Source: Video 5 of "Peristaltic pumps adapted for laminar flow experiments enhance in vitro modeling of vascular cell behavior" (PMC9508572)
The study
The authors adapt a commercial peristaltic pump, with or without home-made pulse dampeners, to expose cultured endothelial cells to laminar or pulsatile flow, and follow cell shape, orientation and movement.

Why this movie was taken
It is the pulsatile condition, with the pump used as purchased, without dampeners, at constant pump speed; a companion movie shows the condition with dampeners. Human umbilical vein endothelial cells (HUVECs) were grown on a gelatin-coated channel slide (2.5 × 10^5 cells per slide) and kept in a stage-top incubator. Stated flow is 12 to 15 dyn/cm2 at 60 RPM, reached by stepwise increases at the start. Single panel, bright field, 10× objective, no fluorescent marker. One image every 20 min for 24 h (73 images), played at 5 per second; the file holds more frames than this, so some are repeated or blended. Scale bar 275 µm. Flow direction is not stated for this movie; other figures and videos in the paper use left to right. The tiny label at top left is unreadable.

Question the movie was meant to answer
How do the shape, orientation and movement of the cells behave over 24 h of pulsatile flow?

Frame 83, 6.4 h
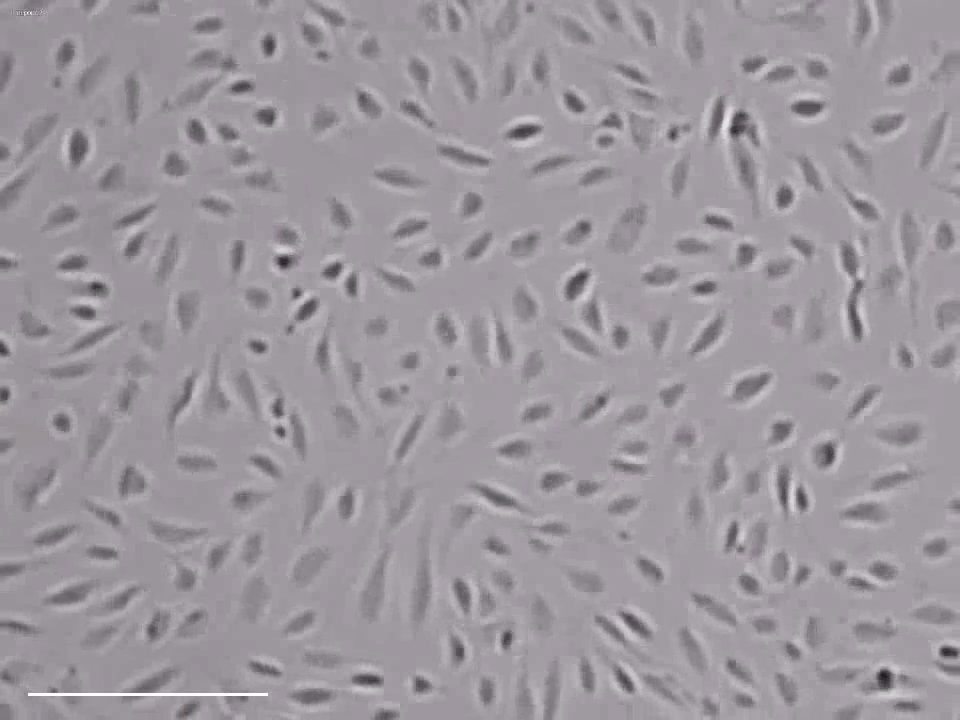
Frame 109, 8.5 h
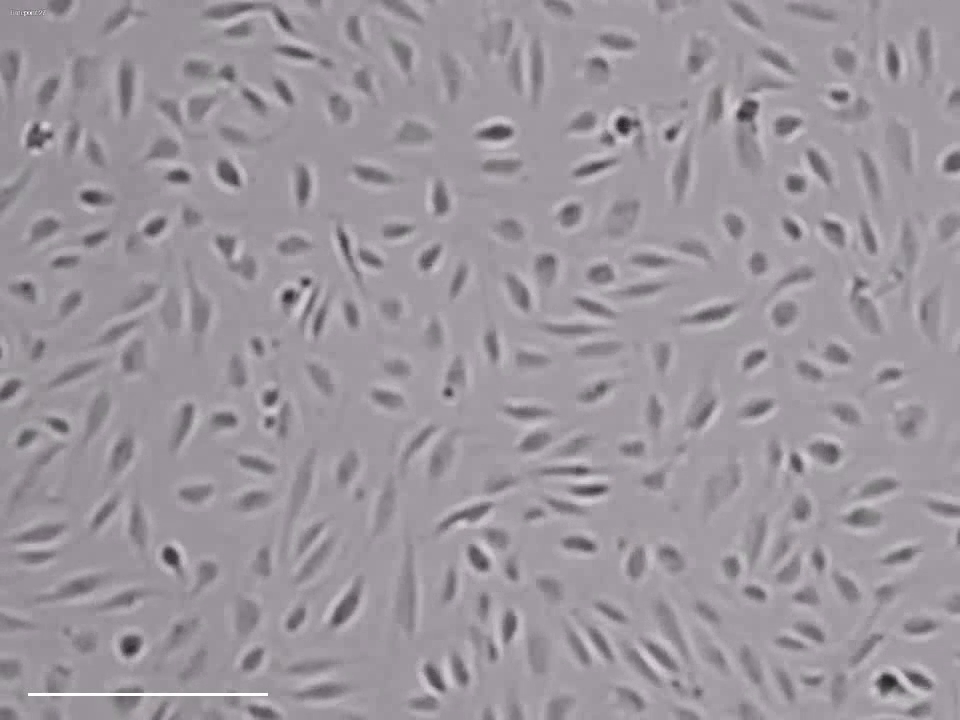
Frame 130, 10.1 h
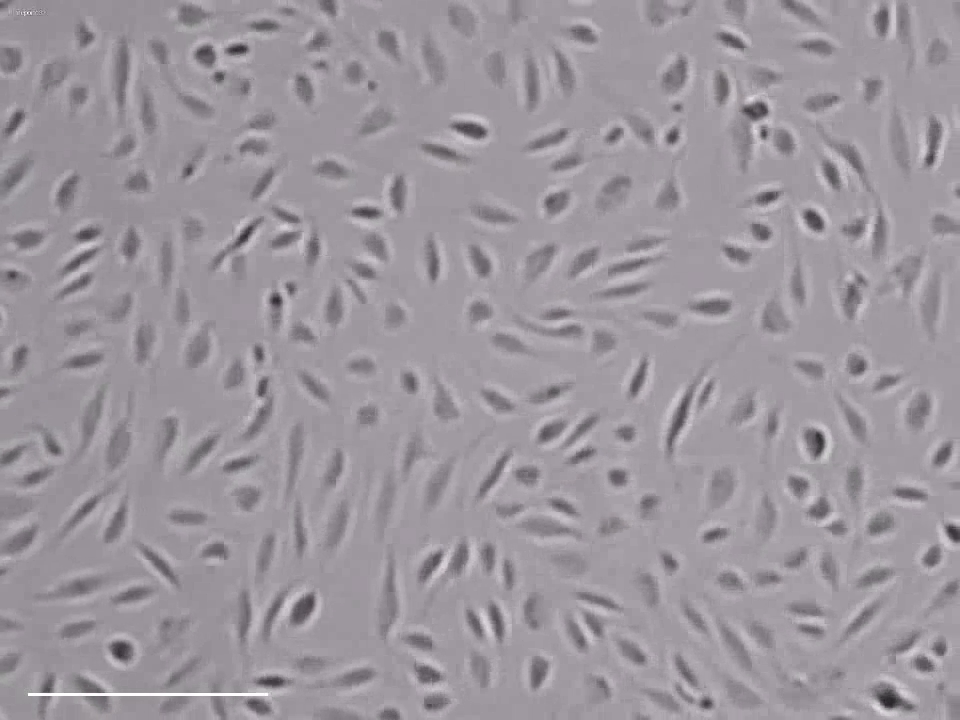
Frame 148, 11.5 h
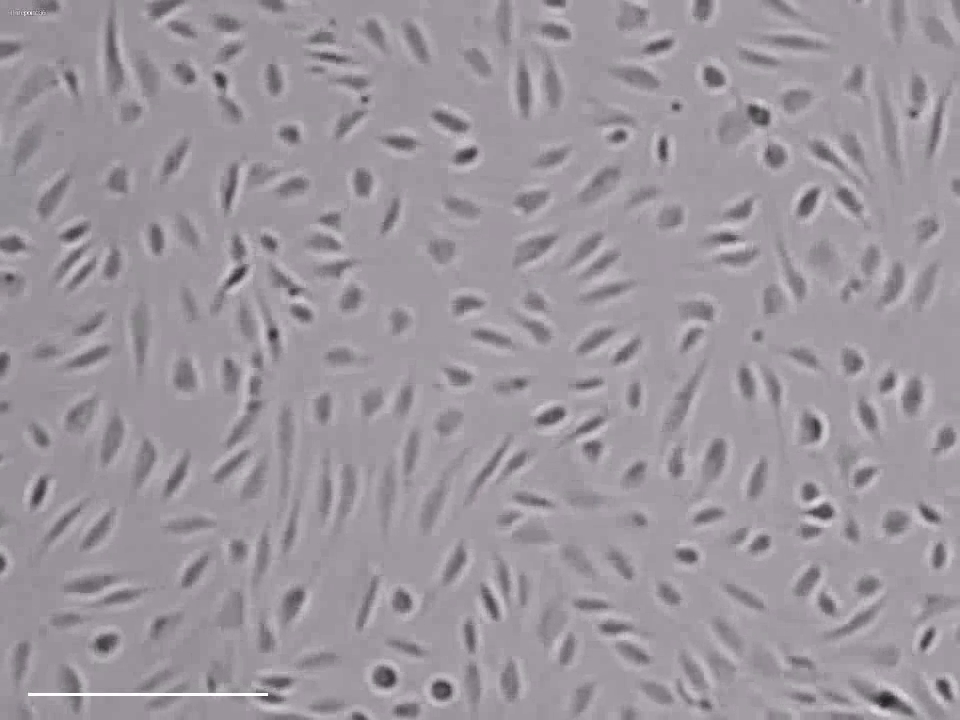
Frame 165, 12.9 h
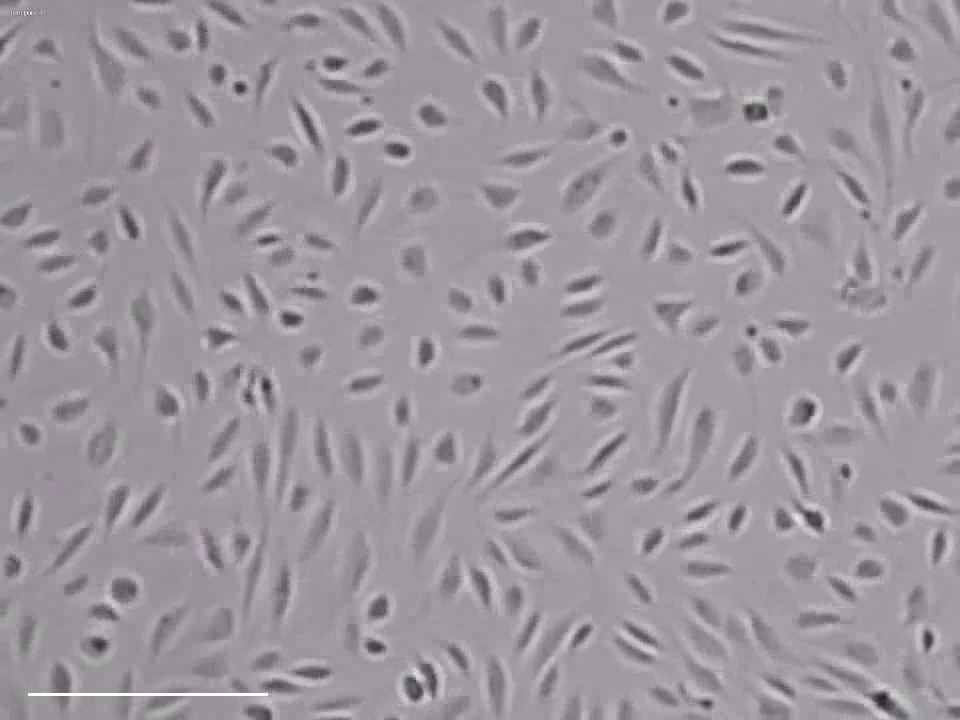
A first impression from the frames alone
Directed migration, probably upstream, appears hours before any common cell axis. Seen: the leftward bias emerged at about 5 to 8 h and kept growing, while measured order stayed near zero to about 14 h; far-right debris stayed put, so this is not stage drift. Context: the notes' comparison gives a similar leftward speed in the dampened companion movie but much stronger left-right alignment. Inference: front-rear polarity may read the mean flow direction, while axis alignment needs steadier flow. One field per condition, unequal density, no static control, and flow direction is not stated for this movie.

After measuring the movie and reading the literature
Cells head one way before lining up
In one field of vessel-lining cells under undampened pump flow, which the paper describes as moving haphazardly, 85 of 95 cells tracked for the full 24 hours ended up to the left, probably toward where the flow comes from, and this shared direction appeared roughly 10 hours before a shared cell orientation could be detected.

Three tests this claim needs cannot be run here: a static slide, a flow reversal and a second undampened field. What follows is one field.

Endothelial cells under flow must settle which way to crawl and how to lay their long axis. In steady flow both usually resolve along the stream. This movie, made with an undampened pump, pulls them apart in time.

From 73 true images I tracked about 280 cells per image. There was no net motion at 0-2 h. By the end 177 of 189 six-hour tracks went left, and 85 of 95 full-length tracks ended left. One block-based test applied to both quantities detects a common direction from 4-6 h and a common axis only from 16-18 h; simple thresholds give 4.7 and 14.3 h. The late axis is steep, about 60 degrees from horizontal.

Several results narrow this. Neighbours were co-aligned from the start, so only a field-wide axis was missing. Taking only the most elongated cells, weak order appears near 4 h, though stronger order still waits until 14 h. Late motion is up-left, and after 20 h one diagonal class loses much of its leftward preference. The drift check on debris is reassuring but poorly matched.

Left is probably upstream: particles in sister clips run left to right and the authors call the same motion in the dampened movie against flow. The circuit schematics are drawn the other way, and the slide's direction is never stated. The pump reverses only briefly each cycle, so cells do have a net direction to read. That they read it through front-rear polarity is inference; no marker was imaged.

In the dampened movie 32 of 33 full-length tracks go left, but direction and axis are both detectable from 0-2 h. The long delay is therefore seen only in the undampened field. Density and cell condition also differ, so the claim that axis alignment needs steadier flow is untested.

The paper calls pulsatile motion haphazard; only 2 of its 10 drawn pulsatile tracks clearly net left, which does not represent this field. Its plotted path length and linearity hide direction.

Upstream polarity with perpendicular cells is known under steady high shear (PMC9165505) and with VEGF-A (PMC7960671). What remains new is live tracking of direction before axis under pulsatile pump flow: a new case of a known kind. A static slide and a mid-run reversal would decide it.

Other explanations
1. A delayed or weaker form of the ordinary response, no special separation (about 40%, can coexist with the main explanation). For: in Video 6 direction also outruns order in size (index >0.5 at 1.7 h, |S| >0.5 at 9 h). Against: the final axis is steep, cos2theta about -0.2, not parallel.
2. Spontaneous collective motion or a density effect unrelated to flow (about 20%). For: one field, halves differ, upward component, local order from the start, no static control. Against: same side as Video 6; density nearly flat across x.
3. Flow runs the other way in this slide, so motion is downstream (about 10%). For: direction not stated; schematics drawn right to left. Against: particles in sister clips.
4. Stage drift (about 3%). For: whole-field drift match unusable. Against: right-hand debris within a few px while full tracks average -187 um; none at 0-2 h; speed varies with cell axis and region.
5. Passive dragging by flow (under 3%): would push the other way if flow is left to right.
6. Tracker bias (under 2%): patch correlation agrees; the tracker gives no bias at 0-2 h and finds the known case in Video 6.

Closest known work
Nearest: PMC9165505 (passages opened). Endothelial monolayers align parallel at 1.4 Pa or perpendicular at 8 Pa with the same upstream Golgi polarity; flow direction is said to drive polarity and intensity to drive structure. Same: one travel sense with an axis across flow. Differs: steady flow, Golgi readout.
PMC7960671 (passages opened): polarity against flow and alignment 'can occur independently'; VEGF-A with high shear gives perpendicular cells that polarise upstream. Differs: fixed cells, chemical cue.
PMC3798183 (passages opened): HUVECs polarise against steady flow; orientation random at low shear.
PMC4895482, PMC13731646 (abstracts only): in vivo polarisation within 4.5 h; migration against flow in shear gradients.
Left as new: live tracks showing common direction before common axis under pulsatile pump flow, in one field, contrary to the source's 'haphazard'.

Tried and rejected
Rejected: tracker bias (patch correlation, unbiased first 2 h); left-right density gradient; bias carried only by horizontal cells (steep cells also drift left, -8 to -9 against about -20 um/h at 20-24 h); lag as an artefact of unequal tests (same block test gives 4-6 h and 16-18 h). Drift is unlikely but only weakly excluded: the whole-field match failed.
Dropped from the finding: 'similar leftward speed' in the two movies holds only late (-4.7 against -15.5 um/h at 6-8 h). Dropped from my first draft: that Video 6 clearly shows direction first; both are detectable there at 0-2 h.

